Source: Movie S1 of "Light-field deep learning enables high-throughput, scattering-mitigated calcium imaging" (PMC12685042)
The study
The authors image neurons in acute neocortical slices from young mice (P12-P30) with a one-photon light-field microscope, which records a whole volume in one camera snapshot. They compare ways of computing volumes from these snapshots, including 2PiLnet, a neural network trained with a two-photon stack and one-photon light fields.

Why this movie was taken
It shows one recording reconstructed three ways. Layer 2/3 excitatory neurons express soma-targeted jGCaMP8f (grey, brighter when calcium rises), introduced by in-utero electroporation. Left: Richardson-Lucy (RL) deconvolution, 1 iteration; middle: RL, 8 iterations; right: 2PiLnet. The related figure shows maximum-intensity projections, x-y above and x-z below; the movie has the same layout. Each volume is about 533 × 533 × 104 µm. Light fields were captured at 100 Hz; the related figure cites a five-second recording. Playback is 0.5x real speed. No clock or scale bar is printed. Some slices in the study received 4-aminopyridine to evoke activity; whether this one did is not stated.

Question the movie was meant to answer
How do the neurons, the background and the changes in brightness over time look in each of the three reconstructions of the same recording?

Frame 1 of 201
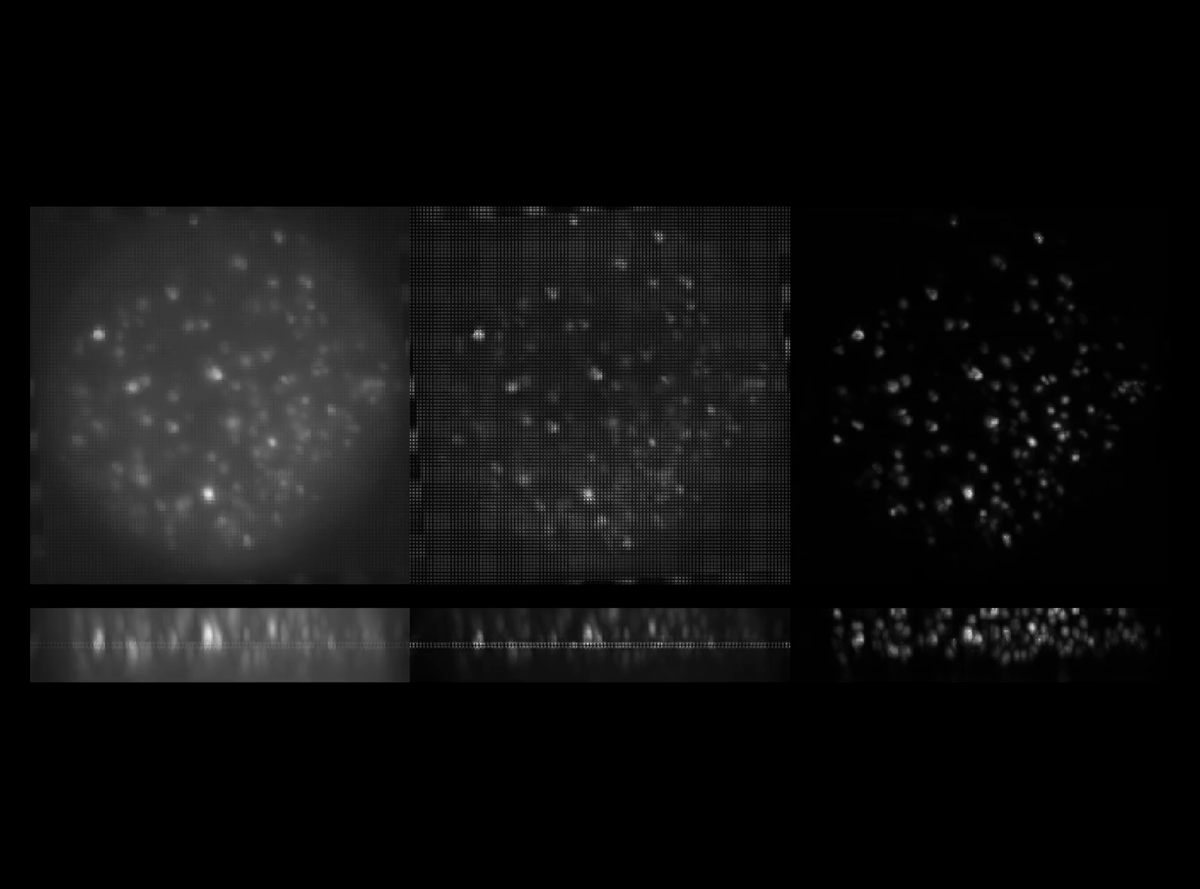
Layer 2/3 excitatory neurons, most of them presumably pyramidal cells, sit here in a living slice that keeps much of their local wiring but has lost its long-range input. An action potential opens voltage-gated calcium channels; calcium enters the soma, binds jGCaMP8f and brightens it within milliseconds to tens of milliseconds, then pumps and buffers clear it more slowly, so a spike or burst should appear as a fast rise and slower decay. In-utero electroporation labels only a subset of neurons, and soma targeting keeps most indicator out of dendrites and axons, which fits the scattered, separate cell bodies with no visible processes.

The recording tests how faithfully each reconstruction assigns light to individual somata. The same bright neurons recur in all three. With one RL iteration they sit in haze, probably scattered and out-of-focus fluorescence, and stretch along depth; eight iterations darken the haze but add a lattice artefact; 2PiLnet gives compact somata, mostly in one half of the depth range, on a dark background, partly shaped by its two-photon training.

A few somata outshine their neighbours, but one frame cannot separate firing from higher expression, resting calcium or favourable depth. This is the reference state, not evidence of silence or activity.

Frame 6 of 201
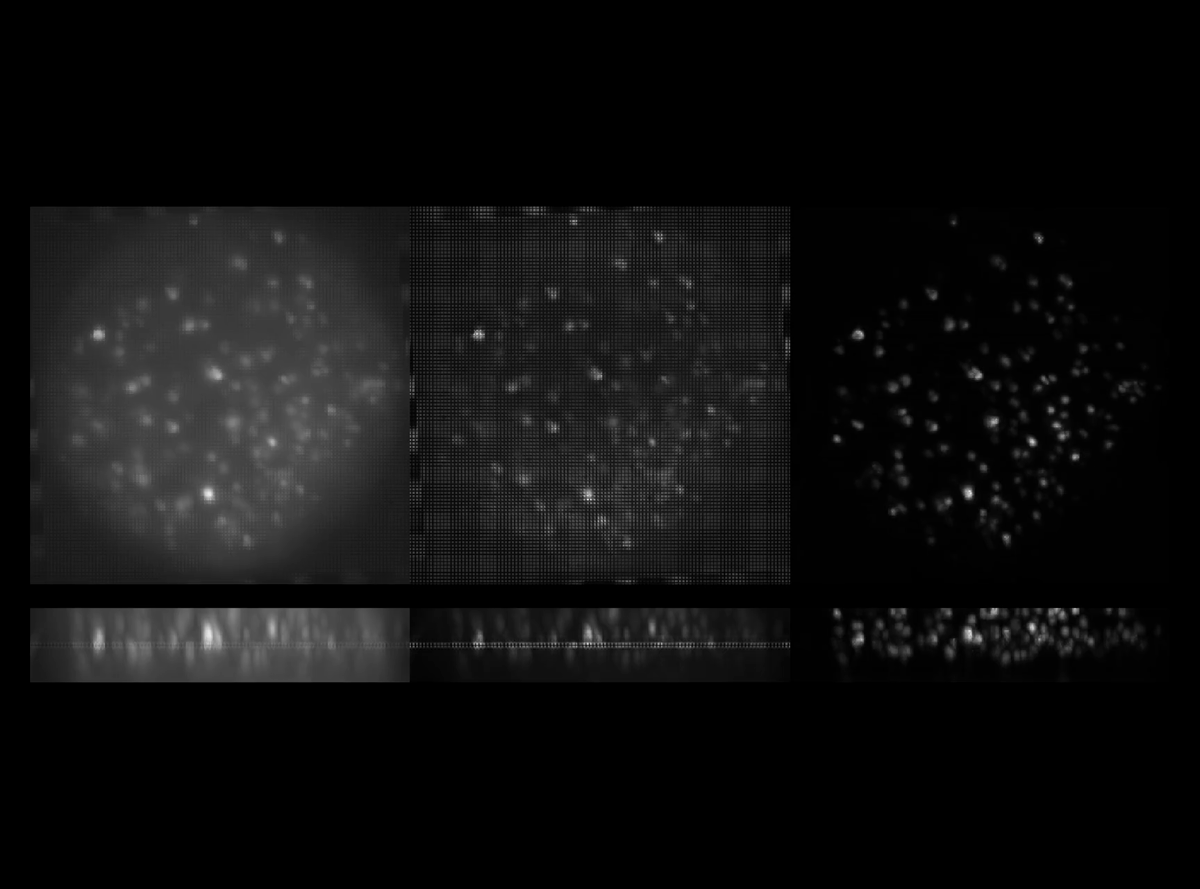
Individual neurons are now changing their calcium independently. One soma in a touching pair, near the bright neuron at the edge of the labelled patch, was bright at the start and fades over several frames while its partner holds steady. Its calcium is probably being pumped out and buffered after firing that began before the movie. Meanwhile, one soma of a separate side-by-side pair brightens, probably as spikes open its calcium channels. If the movie spans the cited five seconds, this interval lasts roughly an eighth of a second, a plausible timescale for jGCaMP8f.

Both changes appear at matching positions in all three reconstructions, so 2PiLnet did not invent them, although shared light-field data cannot rule out crosstalk between touching somata. The opposite directions argue against lamp flicker or focus drift. Most other neurons, including the brightest near the lower part of the patch, stay steady, so their brightness more likely reflects expression, resting calcium or depth than a brief transient. There is no sign of a network-wide burst.

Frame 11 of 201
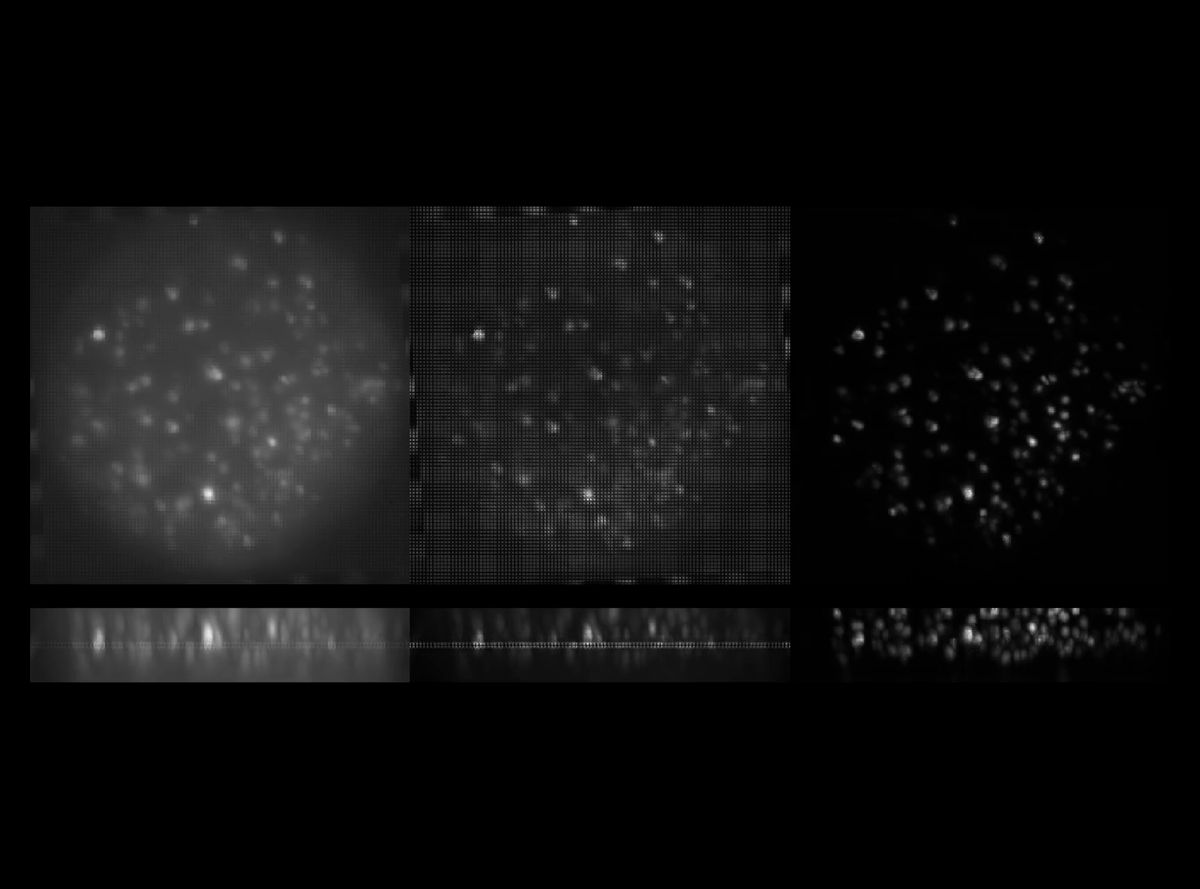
The neuron that had just brightened in the side-by-side pair is now clearing its calcium. Its soma has lost about half of its gain by the end and still outshines its partner. Calcium entry has probably stopped, with buffers, pumps and exchangers lowering the free calcium so that jGCaMP8f unbinds it and dims. If the movie spans five seconds, half is lost in about an eighth of a second, which suits this fast indicator after one spike or a short burst, though brightness alone cannot give the spike count.

Meanwhile a neuron in the densely labelled region fires. Its soma climbs over about three frames, and in 2PiLnet nearly doubles in brightness. The first neuron in the touching pair keeps fading, and a soma at the patch's lower margin, bright from the start, fades more slowly, probably also clearing calcium from firing before the movie.

These changes occur at matching places in all three reconstructions. The partners and most other neurons, including the brightest soma, hold steady, so these are separate single-cell events rather than bleaching, lamp drift or a network burst.

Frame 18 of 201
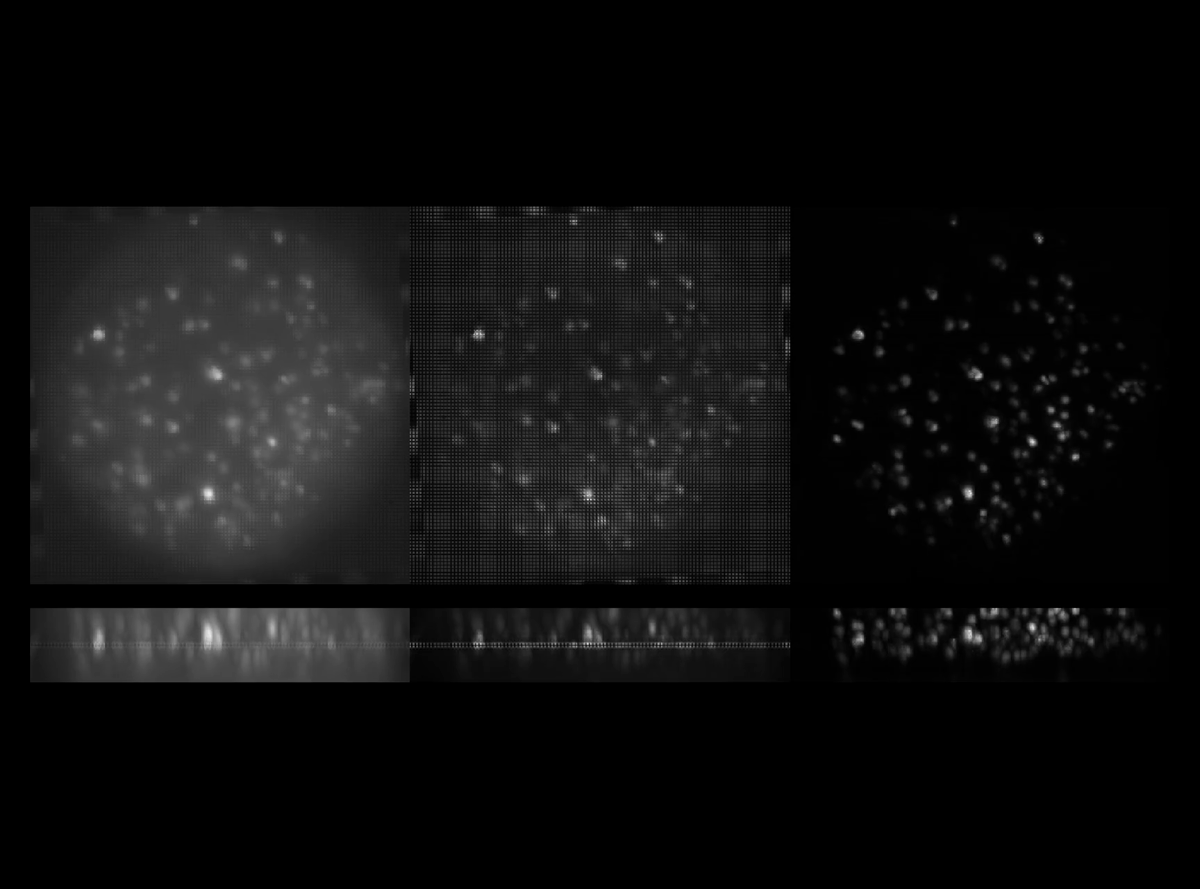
A neuron near the middle of the labelled patch is now raising its calcium. Its soma, which has a dimmer partner pressed against it, is still fading from a raised starting level when the interval begins, then turns and brightens over a few frames. Spikes probably opened its calcium channels before the last load was cleared. If the movie spans five seconds, the climb takes about a tenth of a second, slower than a single spike would be expected to produce with jGCaMP8f, so a short burst is a reasonable guess.

The rise shows in all three reconstructions, by roughly a fifth of the soma's brightness in both the one-iteration and 2PiLnet views. With one iteration a slanted streak also strengthens in depth beside that of the brightest neuron. The two cells lie well apart in the plane and only line up in projection, so this is not the brightest neuron firing.

Other neurons act on their own schedules. One beyond the middle neuron and a faint one at the patch margin light up briefly a little earlier, and the neuron in the dense region starts clearing. Most other somata change little.

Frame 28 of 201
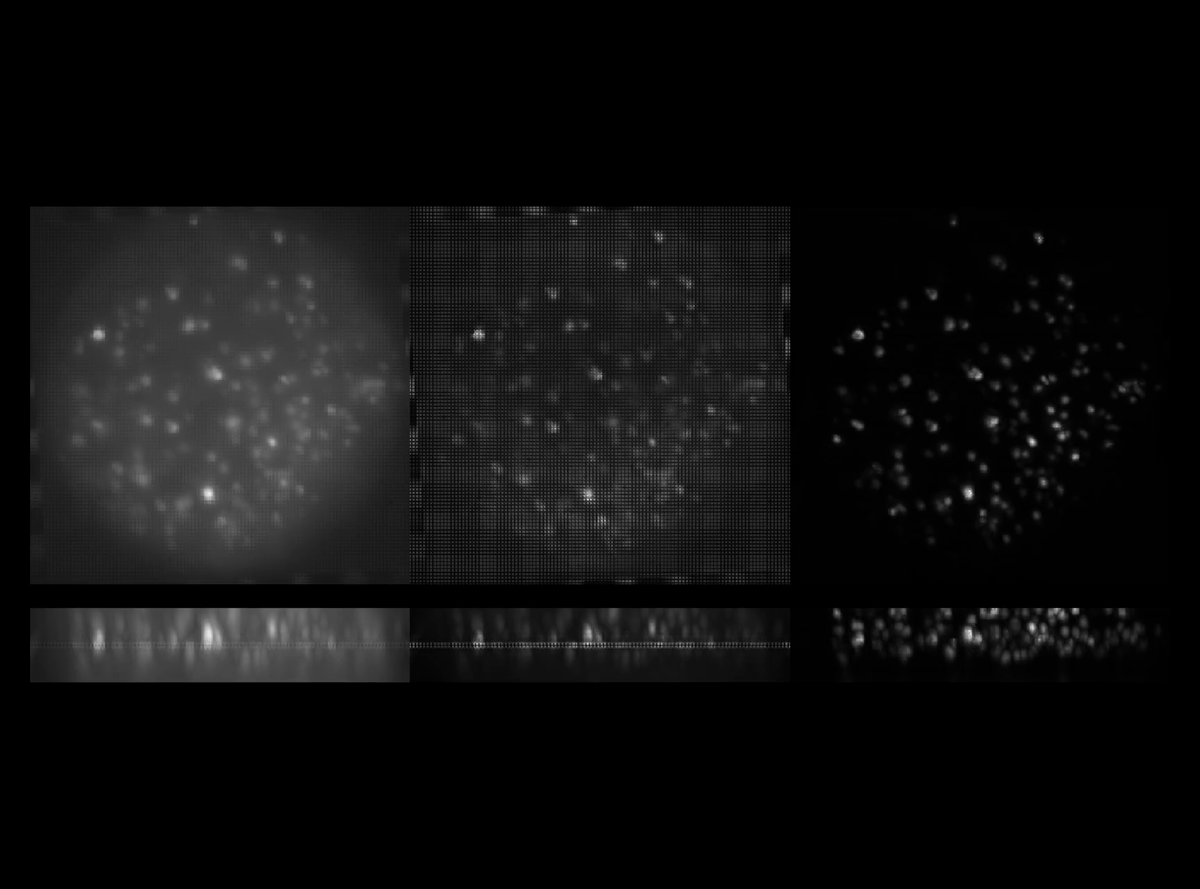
The middle neuron is now clearing the calcium it had just taken up. Its soma dims gradually over the interval, and with one RL iteration its slanted streak in depth fades beside the steadier streak of the brightest neuron. Extrusion and buffering have probably overtaken calcium entry as firing stopped or slowed. If the movie spans five seconds, the fall takes about a fifth of a second so far, similar to the slow decay after the side-by-side pair's first transient.

Meanwhile the active soma of that side-by-side pair brightens again, about midway, and remains well above its partner. Half a second separates its two rises, so this neuron is probably spiking intermittently. The rise is clear in all three reconstructions and is proportionally largest in 2PiLnet, where the soma brightens by about half against a nearly black background.

The soma in the touching pair is almost done clearing its calcium, and the lower-margin soma is still losing its own. Most other somata hold steady, leaving no sign of synchronous recruitment.

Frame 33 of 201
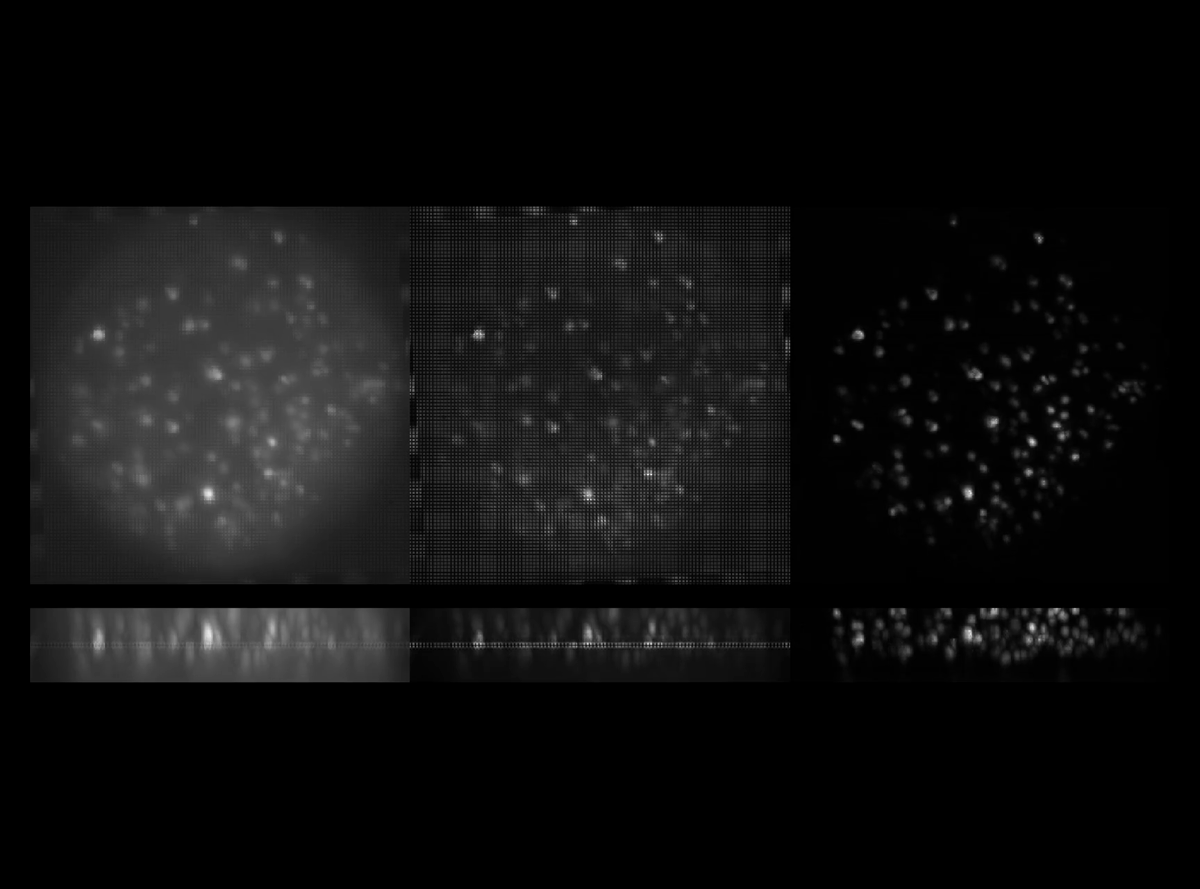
A fourth neuron, previously almost lost among its neighbours, has just fired. It lies beyond the brightest soma, toward the densely labelled side of the patch. After a slight lift, its soma lights up abruptly in a single frame step, stays near peak for a frame or two, and is only slightly dimmer at the end. If the movie spans five seconds, that step takes about 25 ms, much faster than the middle neuron's climb. It suits near-synchronous calcium entry from one spike or a tight burst, with slower clearance just beginning. Its dim baseline probably reflects low resting calcium, so visible somata may undercount labelled neurons.

The event appears at matching positions in all three reconstructions. It brightens the soma by over half with one RL iteration, about doubles it with eight, and takes it from near-darkness to several times its former level in 2PiLnet.

It does not fire alone. A soma between it and the middle neuron jumps in the same tenth of a second, the dense-region neuron fires again, and another across the patch starts to rise. The side-by-side pair's active soma fades toward its partner. Most other neurons stay steady, so activity remains sparse.

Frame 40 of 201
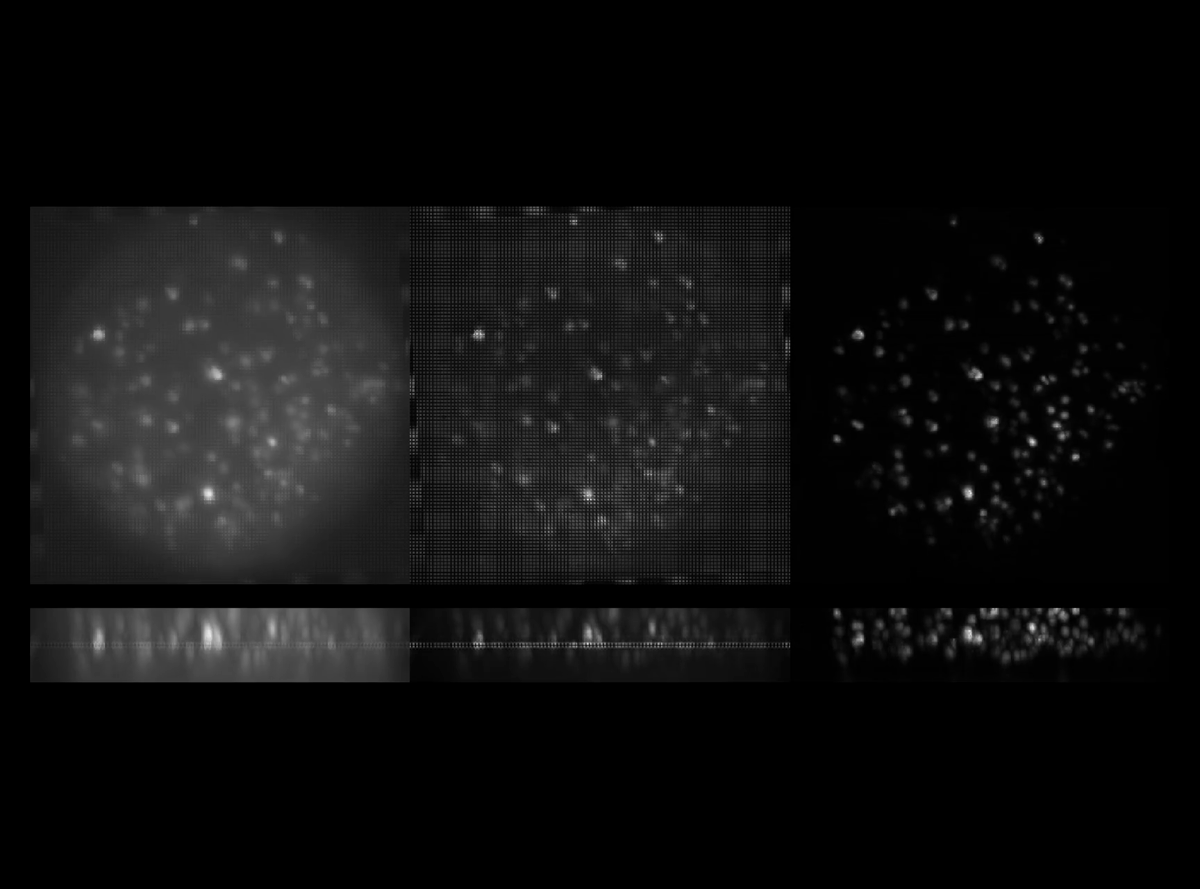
The fourth neuron is clearing its calcium, the slower half of the fast rise and slow fall expected of a spike or tight burst. Its soma dims step by step and has lost more than half of its gain by the end, but still stands above its old level. If the movie spans five seconds, half is gone in about 0.2 s against a rise of about 25 ms, because extrusion and indicator unbinding are slower than calcium entry. The loss follows the same course in all three reconstructions.

Meanwhile the middle neuron takes up calcium again. Its soma brightens sharply late in the interval, by about a quarter with one RL iteration and a third in 2PiLnet, and its slanted streak re-emerges in depth beside that of the brightest neuron. This second rise comes about 0.6 s after the first, which suggests repeated spiking, from recurrent input or the cell's own excitability, which this movie cannot separate.

The neuron across the patch that had begun to rise also keeps gaining calcium. Most other neurons hold steady, so firing remains sparse.

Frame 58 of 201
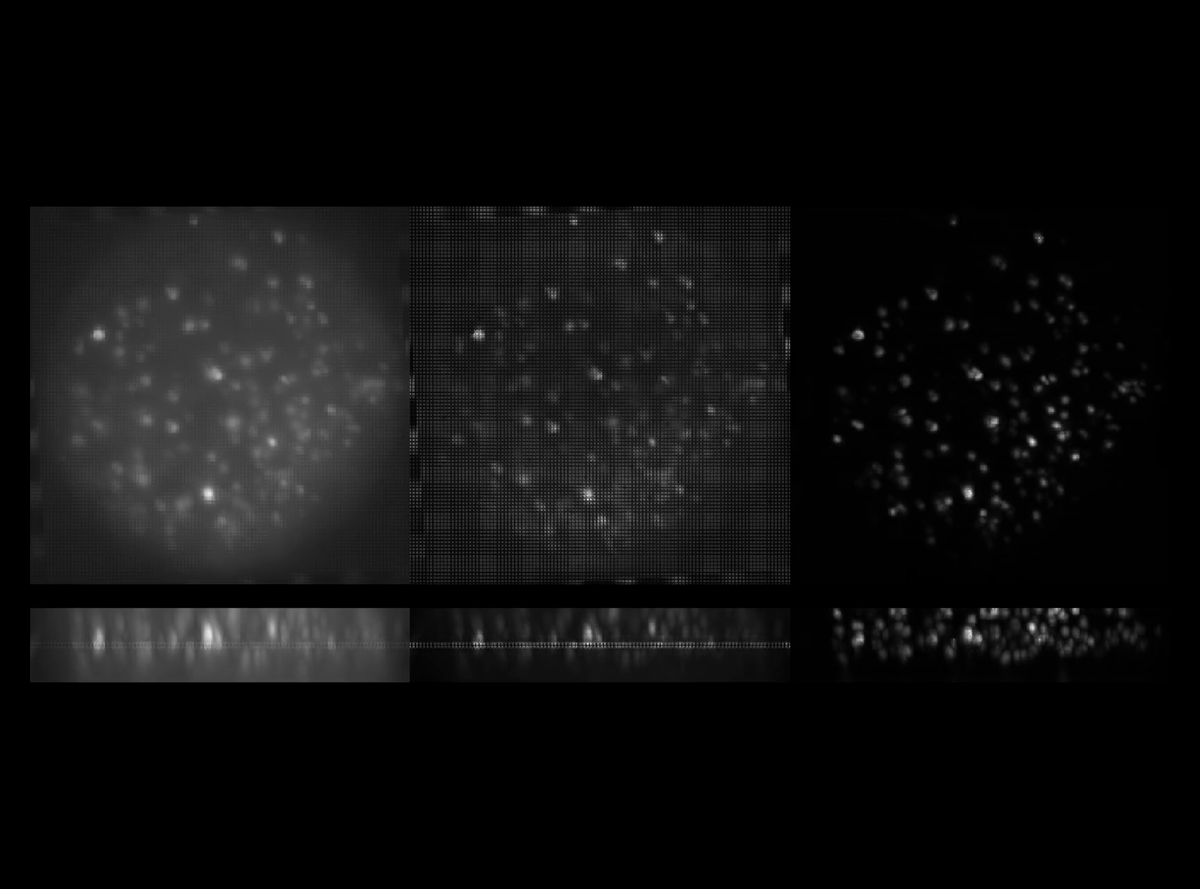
The middle neuron peaks early in this interval and then clears calcium from its second transient, so its latest firing has probably stopped or slowed. Its soma fades gradually in all three reconstructions, and with one RL iteration its slanted streak in depth weakens while the brightest neuron's streak holds. If the movie spans five seconds, the decline is spread over about 0.3 s, too slow for jGCaMP8f's unbinding alone. A lingering calcium load after a burst, or a few late spikes slowing the fall, could explain this. The fourth neuron loses most of what remained of its signal and nears its dim baseline.

Other neurons keep firing one at a time. The side-by-side pair's active soma rises and falls for a third time, again about half a second after its last rise. Near the bright neuron at the patch edge, one neighbour produces a short transient midway, and another, until now dark, lights up in the last frames and more than triples its brightness in 2PiLnet. The neuron across the patch steps up again. The slice is therefore not resting: sparse events continue, each confined to one soma.

